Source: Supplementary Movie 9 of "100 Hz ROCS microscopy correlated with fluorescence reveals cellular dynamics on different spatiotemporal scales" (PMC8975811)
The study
The authors improve rotating coherent scattering (ROCS) microscopy, a label-free method in which an oblique laser beam sweeps a full circle within 10 ms and the backscattered light is summed into one image (about 160 nm resolution). They apply it to several living cell types to study fast motions that longer exposures blur.

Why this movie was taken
It is a magnified region (ROI 1) of a larger recording of two living J774 mouse macrophages with filopodia, thin protrusions typically 100-200 nm wide; no drug treatment is mentioned. Single panel. Colour is a false-colour scale of scattered light (dark = weak, yellow-white = strong), not a fluorescent marker. Illumination is evanescent (TIR), reaching about 0.2-0.3 µm above the coverslip; flat membrane scatters little. Recorded at 100 Hz; the printed clock runs from 39.98 to 59.98 s over 1001 frames. What time zero refers to is not stated. Scale bar 2 µm.

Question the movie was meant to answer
Do the filopodia and the nearby cell cortex move over these seconds, and if so which parts, how and how fast?

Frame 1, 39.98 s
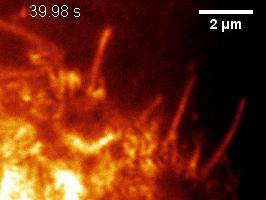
The macrophage is holding several filopodia out from its edge, the probes it uses to touch its surroundings and catch particles. In filopodia generally, a parallel bundle of cross-linked actin filaments stiffens a tube of membrane; actin is added at the tip while retrograde flow draws the bundle back into the cortex, so the balance sets extension or retraction. The cortex at the base, an actin and myosin meshwork under the membrane, can also tug or tilt the shaft, and thermal forces can make it jitter.

Here three slender, nearly straight filopodia of roughly 2-3 µm, with shorter ones among them, point outward in much the same direction. Their visible shafts must lie within a few hundred nanometres of the glass, though a tip could rise out of the evanescent field and look shortened. The outermost curves gently near its base, and the one nearest the thicker cell body is rooted beside a compact strong scatterer, perhaps a cortical density or adhesion. Behind them the cell is crowded with spots, arcs and ring-like structures, probably membrane folds, vesicles and dense cortex, which cannot be told apart without labels.

A single frame cannot show whether any filopodium is growing, retracting or swaying; the next 20 s test that.

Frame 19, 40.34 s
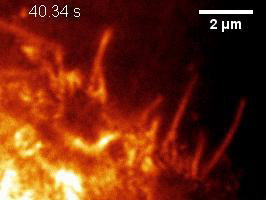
The macrophage's long filopodia hold their length and direction while the cortex behind them rearranges within tenths of a second. All three tips stay nearly in place, and the outermost shaft keeps its bend, as expected of stiff actin bundles. This does not mean assembly has stopped: filopodia usually grow or retract by about 0.1 µm/s or less, too little to see in 0.36 s.

At the root of the filopodium nearest the cell body, the compact scatterer flickers and a faint side limb, already traceable beside the shaft, becomes clearer, so the base looks forked. This may be a second root or a membrane fold varying in height within the evanescent field. The short protrusion beside the outermost filopodium shrinks to a stub around 40.26 s and reappears about 0.4 µm longer than at first by 40.34 s. That is too fast for ordinary actin growth, so it probably tilted toward the glass. Rings and spots in the cell body fade and reappear, consistent with vesicles or folds jittering in depth rather than steady transport.

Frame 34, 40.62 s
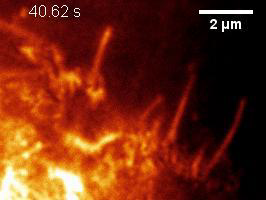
The macrophage's filopodia keep their lines while their bases flicker. At the filopodium nearest the cell body, the root scatterer is compact again, but the side limb stays traceable from it up to the shaft and the tip barely moves. A lasting fork of varying visibility, either a second root or a fold against the shaft, fits better than a limb that extends and withdraws. The short protrusion beside the outermost filopodium loses roughly 0.6 µm of visible length, mostly in the first 0.1-0.2 s. Shrinking this fast fits tilting in and out of the evanescent field better than actin turnover.

The middle filopodium's distal shaft leans less than 0.1 µm toward the cell body, perhaps a thermal sway or a small tug; the outermost one holds its bend. In the cortex, the curved ridge keeps its shape and place while its intensity flickers, probably a persistent fold changing slightly in height. The small ring deeper in the cell breaks up into spots and a short rod, so its outline was transient.

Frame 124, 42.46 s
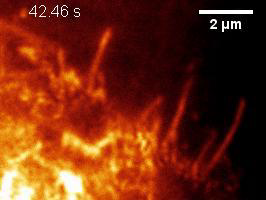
The macrophage's middle filopodium bends toward the cell body and comes back, while the outermost one stays put. Its distal shaft leans inward by about 0.2 µm around 41.0-41.2 s, recovers by about 41.6 s, dips inward briefly near 41.75 s and is again close to its first line by 42.0 s. The lower half of the shaft moves far less, so the free end flexes as an elastic actin bundle would. No tip growth or retraction can be seen.

The short protrusion beside the outermost filopodium first shows about 1 µm, flashes longer at 41.30-41.46 s, and from about 41.7 s mostly shows about 1.5 µm while leaning outward. Jumps this fast are far beyond usual filopodial growth, which strengthens the tilting explanation.

At the filopodium nearest the cell body, the fork of shaft and thin side limb becomes easier to see and stays, favouring a persistent fold or second root. Nearby, a roughly 1 µm ring, perhaps a vesicle or looped fold, persists despite flickering. The adjoining strand, bent over like a hook beside the strong scatterer, straightens by the end. The cortical ridge also endures.

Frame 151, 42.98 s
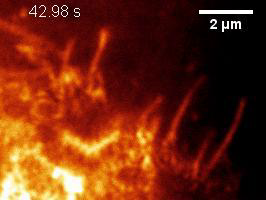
The macrophage's curved strand beside the strong scatterer now springs free as a projection. Hooked over until about 42.4 s, it stands straight at 42.50 s and by 42.54 s points outward from the cell edge as a protrusion of about 1 µm, its tip some 0.4 µm from where it was; it then rocks from image to image. A filopodium whose end had been held or folded against the cell and was released is a probable reading; growth is far too slow to explain it. A faint line remains where the hook lay, so part of that strand may be a separate fold.

The middle filopodium bends the other way. Its root keeps its place while the distal shaft swings about 0.5 µm toward the outermost filopodium, mostly after 42.7 s. The filopodium nearest the cell body makes small inward flicks of about 0.1 µm. The outermost filopodium stays still, so these are independent motions, not drift of the whole cell. Thermal forces, or a pull or twist from the root, could flex a thin actin bundle; these frames cannot separate them.

A faint spot beyond the middle tip stays put as the shaft swings away, so it is probably not part of that shaft. The nearby ring and the cortical ridge persist.

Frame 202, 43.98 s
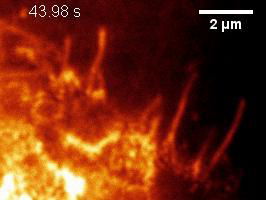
The macrophage's middle filopodium lashes back and forth rather than staying bent. Its distal shaft partly recoils by 43.1-43.2 s, whips outward by about 0.5 µm at 43.30-43.34 s and is nearly straight again one image later, at 43.38 s. A smaller outward bend follows at 43.50-43.74 s, and it ends nearly straight. The largest reversal takes about 0.04 s, some 10 µm/s, while the lower half of the shaft hardly moves. This suggests an elastic actin bundle flexing about a held base, under thermal forces or brief tugs, rather than a steady pull. The faint spot beyond its tip keeps its place and strength whether or not the shaft points at it, so it is a separate object, perhaps debris or a remnant on the glass.

A thin curved strand is visible below this root, perhaps the bundle's continuation into the cortex or an adjoining fold.

The filopodium nearest the cell body tips about 0.15-0.2 µm inward only in the last 0.1 s, while its fork persists. The freed protrusion beside the strong scatterer tilts inward around 43.6-43.7 s and keeps rocking by about 0.1-0.2 µm. The outermost filopodium and cortical ridge hold their places.

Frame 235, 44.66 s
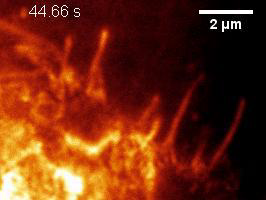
The macrophage's middle filopodium flexes again while its root stays put. Its distal shaft is nearly straight except for one sharp outward flick of about 0.3 µm at 44.18 s, gone in the next image 0.04 s later, and then leans some 0.3 µm toward the outermost filopodium in a few quick steps after 44.5 s. The faint spot beyond its old tip position stays behind, as in the earlier swings. The filopodium nearest the cell body loses its inward kink by about 44.1 s, its tip springing back about 0.1-0.15 µm, so that bend was a brief elastic flexure. The outermost filopodium remains still.

Between the ridge and the middle filopodium, the cortex changes in appearance from one image to the next. A Y-shaped strand forms at 44.22 s, breaks into spots, then reappears in much the same place at 44.66 s. Recurrence at one site suggests a lasting fold or protrusion base fluctuating in height, probably not actin disassembling and rebuilding, although interference between neighbouring scatterers could add to the flicker. The adjacent ridge keeps its bent shape throughout, so it is probably better anchored.

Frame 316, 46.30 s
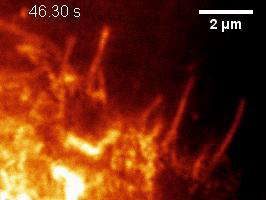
The macrophage's middle filopodium makes its widest bends here, with no net growth. Its distal shaft whips outward by about 0.5 µm at 44.94-44.98 s, stays partly bent, whips out again at 45.18 s and snaps nearly straight by 45.26 s. That recoil covers about 0.5 µm in under 0.1 s, over 5 µm/s. Smaller outward bends follow at 45.8 and 46.0-46.2 s. Repeated reversals without a fixed rhythm again fit an elastic actin bundle driven by thermal forces or brief tugs.

The shaft just above the root moves by less than about 0.05 µm, so the base is held. What changes is which of two limbs below it scatters more: the curved strand at first, the limb nearer the cell body by 46.1-46.3 s. The strand may be a membrane fold between neighbouring roots or a second root of the bundle.

The short neighbour of the outermost filopodium is compact around 45.0-45.1 s, lengthens, and from about 45.6 s leans outward by roughly 0.2 µm, shrinking to a stub only at 45.74-45.78 s. This combines a lasting lean with quick tilts in and out of the evanescent field. The fork at the filopodium nearest the cell body clears into a stable triangle. The outermost filopodium and cortical ridge hold, while the cortex between keeps flickering.

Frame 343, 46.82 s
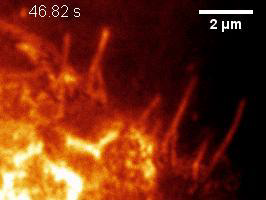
The macrophage's cortical ridge now changes shape at its bend, so it is less fixed than I described. Its outer ends stay put, but between 46.62 and 46.74 s the joint goes from a simple V to a forked shape with a short stub of about 0.2-0.3 µm, still present at the end. This could be two membrane folds sliding or lifting apart where they meet; an interference change between close scatterers is the alternative. The cortex beside it keeps exchanging spots every tenth of a second.

The protrusion beside the compact strong scatterer rocks repeatedly, its tip moving about 0.1-0.2 µm each way within roughly 0.1 s and without settling. Irregular reversals about a held base suit thermal jitter of a short, flexible projection better than a steady pull. The middle filopodium sways only about 0.1 µm, and the strand again appears to join its shaft, leaving their relation unresolved. The outermost filopodium remains still, while its short neighbour shows a few tenths of a micrometre more length, again probably by tilting.

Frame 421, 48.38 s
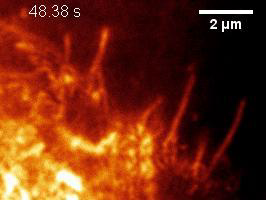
The macrophage's cortical ridge flickers between a V and a smoother arc from one image to the next, while its location holds. The joint alternates between a blunt spot, a short stub and a smooth curve, and the depth of the V shows no steady trend, so this is not a gradual relaxation. A bead flashes at the ridge's outer end at 48.02 s. A flexible membrane fold jittering in height and curvature probably explains this, though interference between close scatterers may exaggerate the changes.

In the neighbouring cortex most spots rearrange between images, yet one keeps its place throughout, suggesting an anchored density or small membrane fold amid more mobile material.

At the filopodium nearest the cell body, a compact scatterer appears at the fork's base by 48.14 s and persists, perhaps a vesicle or fold entering the evanescent field; the shaft and tip barely move. The middle filopodium stays close to its line apart from brief outward flicks, the clearest of about 0.2 µm at 47.46 s and gone 0.04 s later. The outermost filopodium stays still.

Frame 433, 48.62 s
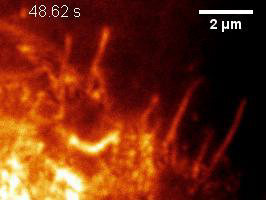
The macrophage's middle filopodium bends again, staying nearly straight until 48.54 s and then swinging about 0.3-0.4 µm toward the outermost one by 48.58-48.62 s. Its root barely moves and the shaft curves, while the faint spot beyond its old tip stays behind, further supporting a separate object. At several µm/s this is passive flexing of the actin bundle or a brief tug, not growth.

The short protrusion beside the outermost filopodium leans outward at 48.46 s, returns by 48.50 s and leans out again at the end, about 0.3 µm each way. Such fast reversal suggests thermal rocking. The outermost shaft holds still.

The cortical ridge keeps its place and ends as a smooth arc. A bead-like swelling flashes at its outer end at 48.42 s, and a stub shows below it at 48.58 s. Features that come and go at the same sites suggest a lasting fold fluctuating in height, or interference. The anchored cortical spot persists amid its changing neighbours.

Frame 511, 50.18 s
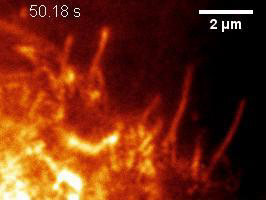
A slender filopodium flashes into view at the outer end of the macrophage's cortical ridge, sweeps sideways and vanishes. Absent at 49.22 s, it is visible by 49.30 s as a faint, straight shaft approaching 2 µm, comes and goes, leans several tenths of a micrometre outward by 49.74-49.90 s and is gone by about 50.0 s. It is far too fast for growth and retraction, so it is probably a free, mobile filopodium swinging down into the evanescent field and out again.

The middle filopodium recoils from its outward bend by 48.66 s and then sways about its straight line, its distal shaft leaning inward at 49.14 and 50.18 s with an outward flick at 49.98 s. Its root stays nearly fixed, so elastic flexing still fits. Leaning inward brings its tip up to the faint spot, which does not move.

The short protrusion beside the outermost filopodium shifts back toward the cell body at about 49.5-49.6 s and stands nearly upright afterward. The outermost shaft hardly moves. The nearby cortex turns from spots to oblique stripes and its anchored spot loses its compact shape; interference may contribute.

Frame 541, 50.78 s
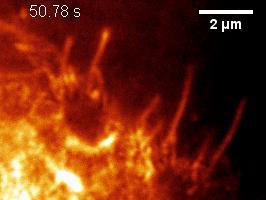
The macrophage's slender protrusions keep rocking, each on its own. The short protrusion beside the outermost filopodium leans outward by 50.30 s, stands nearly upright at 50.46 s, then leans out again and ends dimmer, its tip about 0.4 µm further out. The middle filopodium straightens and flicks only about 0.2 µm outward at 50.22 s, then returns and stays near its starting position while its neighbour is still displaced. Independent thermal rocking or local tugs explain this better than a shared push. The middle shaft also meets the strand at its root only intermittently, consistent with a separate fold.

In the cortex between the ridge and that root, the oblique stripes give way to an arched strand over 1 µm long at 50.30 s. It breaks into beads, reforms along much the same line at 50.58 s and ends beaded. Its recurrence suggests a lasting fold fluctuating in height, with interference perhaps adding to the beading.

The ridge, the outermost filopodium and the forked one stay in place.

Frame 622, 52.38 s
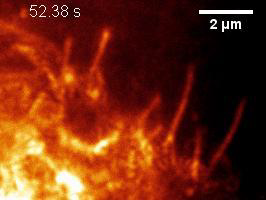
The macrophage's middle filopodium shifts outward, quivers there and returns without net growth. Its distal shaft moves about 0.1-0.2 µm toward the outermost filopodium by about 51.0 s, jitters around that line with brief flicks such as one at 51.30 s, and leans inward again from about 52.2 s. The shaft straightens as it sways, then regains its gentle curve, as a held elastic bundle would. The lean lasts about a second, but fast flicks ride on it, so a slow cortical shift and thermal bending may act together. A compact scatterer flickers at its root, beside the separate-looking strand, perhaps cortex or a fold shifting in height.

The short neighbour rocks out of step and ends upright, its tip about 0.3 µm nearer the cell body, further supporting independent motion.

In the cortex, an oblique band about 1 µm long is clear at 51.86 s, splits into stripes and returns in nearly the same place at 52.38 s, suggesting a persistent fold. The cortical ridge alternates between V and arc without relocating. The outermost and forked filopodia hold still.

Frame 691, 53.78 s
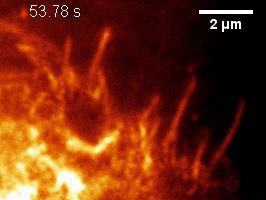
The macrophage's filopodia keep swaying on lasting roots, without clear net growth. The middle filopodium stays near its earlier line until about 53.5 s, then straightens and leans some 0.1-0.2 µm outward. It looks about 0.4 µm shorter at the end mainly because it no longer lines up with the faint spot, which stays where the tip had pointed; that spot is a separate, fixed object, perhaps on the glass. The short neighbour rocks rather than holding one tilt: it leans outward around 52.9-53.3 s, stands upright and long near 53.4 s, then leans out again.

In the cortex beside the middle root, the strand becomes a Y at 52.86 s; its side limb then fades, and the strong scattering moves down, up and down again along the stem. This back-and-forth suggests a persistent fold changing height, or interference, rather than directed transport.

The compact scatterer near the cell body becomes diffuse, while the fork's outer limb becomes traceable about 1.5 µm into the cortex, supporting a lasting fold or second root. The ridge and outermost filopodium hold.

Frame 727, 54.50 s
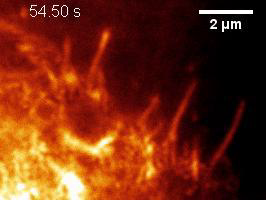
The macrophage's short protrusion beside the outermost filopodium rocks about a held base. It leans outward at 53.90 s, is nearly upright at 54.02 s, leans out again at 54.14 s and ends upright, its tip about 0.4 µm closer to the cell body and its visible length a few tenths of a micrometre shorter. Reversals within about 0.1 s again favour thermal rocking and tilting over growth. The middle filopodium keeps its slight outward lean, apart from a brief outward flick of about 0.2 µm at 54.22 s that is gone by 54.30 s. Its lower shaft curves smoothly into the strand at its root; the strand may be part of the bundle, though a fold lying against it would look the same.

In the cortex, a strand about 1.5 µm long alternates between a continuous arc and separate beads along one line, consistent with a lasting fold fluctuating in height, or with interference. Near the cell body, the diffuse scatterer is compact again by 54.02 s and stays so, while the fork's outer limb fades, so its visibility is intermittent. The ridge and outermost filopodium hold.

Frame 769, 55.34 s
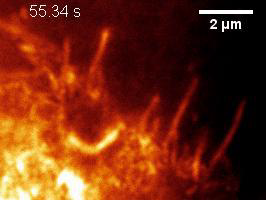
The macrophage's middle filopodium makes a longer-held outward bend. Its distal shaft curves about 0.2-0.3 µm toward the outermost filopodium at 54.78 s, holds that arc until 54.90 s and is mostly back by 54.98 s, leaving the faint spot behind. Here the bend lasts over 0.1 s instead of a single image, so a brief tug at the root is as plausible as thermal flexing. Below it, the root keeps its place while its two limbs vary in visibility: the shaft runs into the curved strand at 54.50 s, both limbs meet at a clear fork by 54.78 s, and from 55.18 s the shaft lines up with the limb nearer the cell body. A separate fold or second root touching the shaft fits this best.

The short neighbour of the outermost filopodium leans out and lengthens at 54.62 s, shrinks to a stub for about 0.4 s, then stands up and leans out again by 55.34 s, again consistent with tilting.

Closer to the cell body, a thin limb beside the roughly 1 µm protrusion comes and goes, probably another small fold. The cortical ridge flickers between V and arc, as a flexible fold might, while the beaded strand fades. The outermost and forked filopodia hold.

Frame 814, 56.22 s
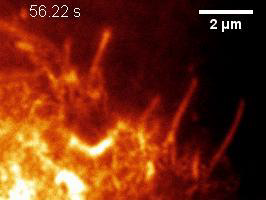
The macrophage's middle filopodium flexes outward several times in a row. Its distal shaft bends about 0.2-0.3 µm toward the outermost filopodium at 55.54, 55.62, 55.70 and 55.78 s, with partial recoils between, and is back by 55.94 s, leaving the faint spot behind. Reversals every 0.04-0.1 s on a held root again fit elastic flexing.

The cortical ridge keeps its place while it flickers between an arc and a V; a downward stub shows at the joint at 55.78 s. It has returned at the same joint several times, favouring a lasting fold that fluctuates in height, or interference there.

In the neighbouring cortex, strand and spots alternate along one line: a compact spot at the inner end at 55.50 s merges into a continuous strand by 55.66 s, then stands alone again at 56.22 s. Probably one fold changes height, rather than material travelling along it.

The short neighbour stays leaned out until about 55.8 s, then rocks and ends upright and some 0.5 µm shorter, so it can hold a tilt for about half a second before reversing. The outermost filopodium remains still.

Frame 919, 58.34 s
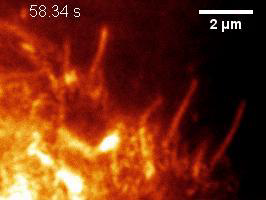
The macrophage's cortical ridge scatters more and more from the arm nearer the filopodia, but in pulses rather than as steady thickening. That arm brightens and dims within about 0.1-0.2 s, strong at 57.70, 58.02-58.14 and 58.34 s and weaker at 57.82 and 58.26 s. The ridge stays in place, so the fold is probably pressing closer to the glass there intermittently; interference could look similar.

The middle filopodium bends about 0.2 µm outward at 57.22-57.30 s and springs back by 57.34 s, with its root fixed.

Beside the ridge, the strand gains a side limb at 57.30 s and again at 57.98 s but is straight in between and afterward, again fitting a persistent fold. By the end it lines up with a bent, roughly 1 µm protrusion and may be its root.

The short neighbour of the outermost filopodium leans out, shrinks to a stub at about 57.3 s, stands up and leans out again from about 57.9 s. The filopodium nearest the cell body tips about 0.15 µm inward at 58.30 s and stays so. The outermost holds, and none shows clear net growth.

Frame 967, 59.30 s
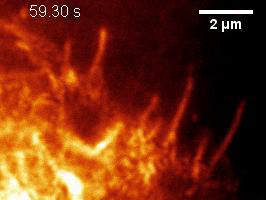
The macrophage's cortical ridge keeps pulsing in its nearer arm. The compact body there is still strong at 58.50-58.58 s and gone by 58.66 s, leaving a V that alternates with an arc to the end. A fold repeatedly pressing closer to the glass, or interference, fits better than lasting accumulation.

The neighbouring strand forks at 58.50 s, is continuous again at 58.82 s and ends broken into spots. The bent protrusion above it persists and straightens, its tip shifting about 0.15-0.2 µm toward the cell body, so their link is uncertain.

The middle filopodium's root opens into a fork from 58.50 s, often with a stronger scatterer at the junction, supporting a second root or fold. Its distal shaft moves inward by about 0.2 µm at 58.62 s and, after smaller sways, ends bent 0.1-0.2 µm inward, its tip close to the faint spot. The spot itself has not moved, so the two need not be joined. The short neighbour shrinks to a compact spot at about 58.50 s, then reappears at over 1 µm, probably by tilting. The outermost filopodium holds.

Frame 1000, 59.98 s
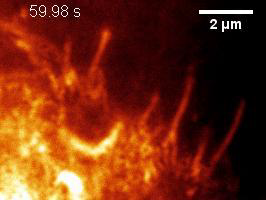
The macrophage ends the recording with its filopodia flexing and its cortex flickering about lasting sites. The middle filopodium sways about 0.2 µm outward by 59.50-59.62 s, does so again at 59.90 s and is back at the end; its root fork blurs at 59.62 s but returns, further supporting a second root or fold. The filopodium nearest the cell body loses its inward kink and straightens, its tip moving 0.1-0.15 µm outward, as an elastic bundle would. The short neighbour of the outermost filopodium gains a compact scatterer at its root at 59.74-59.86 s, largely gone by 59.98 s, perhaps membrane briefly nearing the glass.

The cortical ridge brightens in its nearer arm at 59.42 and 59.74 s, then rounds into an even arc, consistent with a flexible fold changing height. The adjoining strand reforms and breaks up again.

Over 20 s, bending, tilting and cortical fluctuation dominate, while the outermost filopodium stays still to within a few hundredths of a micrometre. No clear net growth appears, though slow actin turnover balanced by retrograde flow would be invisible here.

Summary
The macrophage holds actin-filled filopodia out from a restless cortex. Filopodia generally combine tip assembly with retrograde flow, but over these 20 s what shows is flexing, tilting and cortical fluctuation.

The middle filopodium bends like a rod clamped at its root. It leans inward at 41.0-41.2 s, swings outward by 42.98 s, and makes its widest whips at 43.30-43.34, 44.94 and 45.18 s; shorter outward bends follow at 48.62, 54.78-54.90 and 55.5-55.8 s. A hooked strand beside the strong scatterer springs free as a 1 µm protrusion at 42.50-42.54 s. Another filopodium sweeps into and out of the evanescent field at the ridge's outer end between 49.30 and about 50.0 s. The short neighbour of the outermost filopodium rocks and varies in visible length, probably by tilting. The outermost shaft barely moves, which excludes drift of the whole cell.

In the cortex, the ridge flickers between V and arc without relocating, while neighbouring strands break up and reform along the same lines. Probably these are lasting membrane folds fluctuating in height, though interference may exaggerate the changes.

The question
Largely answered: motion is clear, its cause is not. The middle shaft's sideways range grows from about 0.04 µm half a micrometre above its root to 0.26 µm at 1.7 µm and 0.5 µm at 2.2 µm (compare 43.30, 45.18 and 45.26 s). Its fastest reversals reach about 10 µm/s between images 0.04 s apart, so still faster motion may be hidden. Slower leans lasting up to seconds underlie these flicks. The short neighbour leans and stands up by 0.3-0.5 µm, sometimes within 0.1 s. The outermost tip stays within about 0.04 µm sideways. Cortical strands and ridge change from image to image, in place.

The measured ends of the outermost and the nearest filopodium shift by less than 0.1 µm along their length in 20 s, so no net growth is evident; a filopodium elsewhere on these cells (Supplementary Movie 10) lengthens by about 0.1 µm/s. Movement in depth cannot be excluded. Fast sideways bending is known in these macrophages (7° in 64 ms, PMC4964612), and filopodia can also be turned by active twisting of their actin (PMC8960877); this movie cannot separate thermal bending, cortical tugs and twist.

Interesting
1. Neighbouring filopodia differ in mobility: the outermost is still while the middle one swings. The outermost already lies along nearly the same curve in the parent recording (clock 0-12 s), whose title distinguishes static adherent from highly dynamic dorsal filopodia, so it probably adheres along the glass while the middle one's outer part is free. The difference is certain, the cause likely but not shown. Adhesion-protein fluorescence, a non-adhesive coating, or myosin inhibition with tracking of bending fluctuations would test it.

2. The filopodium nearest the cell body has a fork at its root from the start, although its side limb fades at times. It could be two merging actin bundles or a fold against one shaft. I am confident that the fork persists, unsure of its identity. Correlated actin and membrane labels, or electron microscopy of the same cell, would decide.

3. The protrusion that springs from the hooked strand at 42.54 s rocks by 0.1-0.2 µm at first and settles to a few hundredths of a micrometre by about 50 s. A filopodium released from the cell surface that then comes to rest near the glass fits, with moderate confidence; a separate filopodium tilting into view is the alternative. Alternating TIR with deeper illumination would separate these.

4. The faint spot near the middle tip never moves, and it lies at the same place in the parent recording, where that filopodium ended several tenths of a micrometre short of it. It is therefore not the tip; it may be debris or a membrane remnant on the glass.

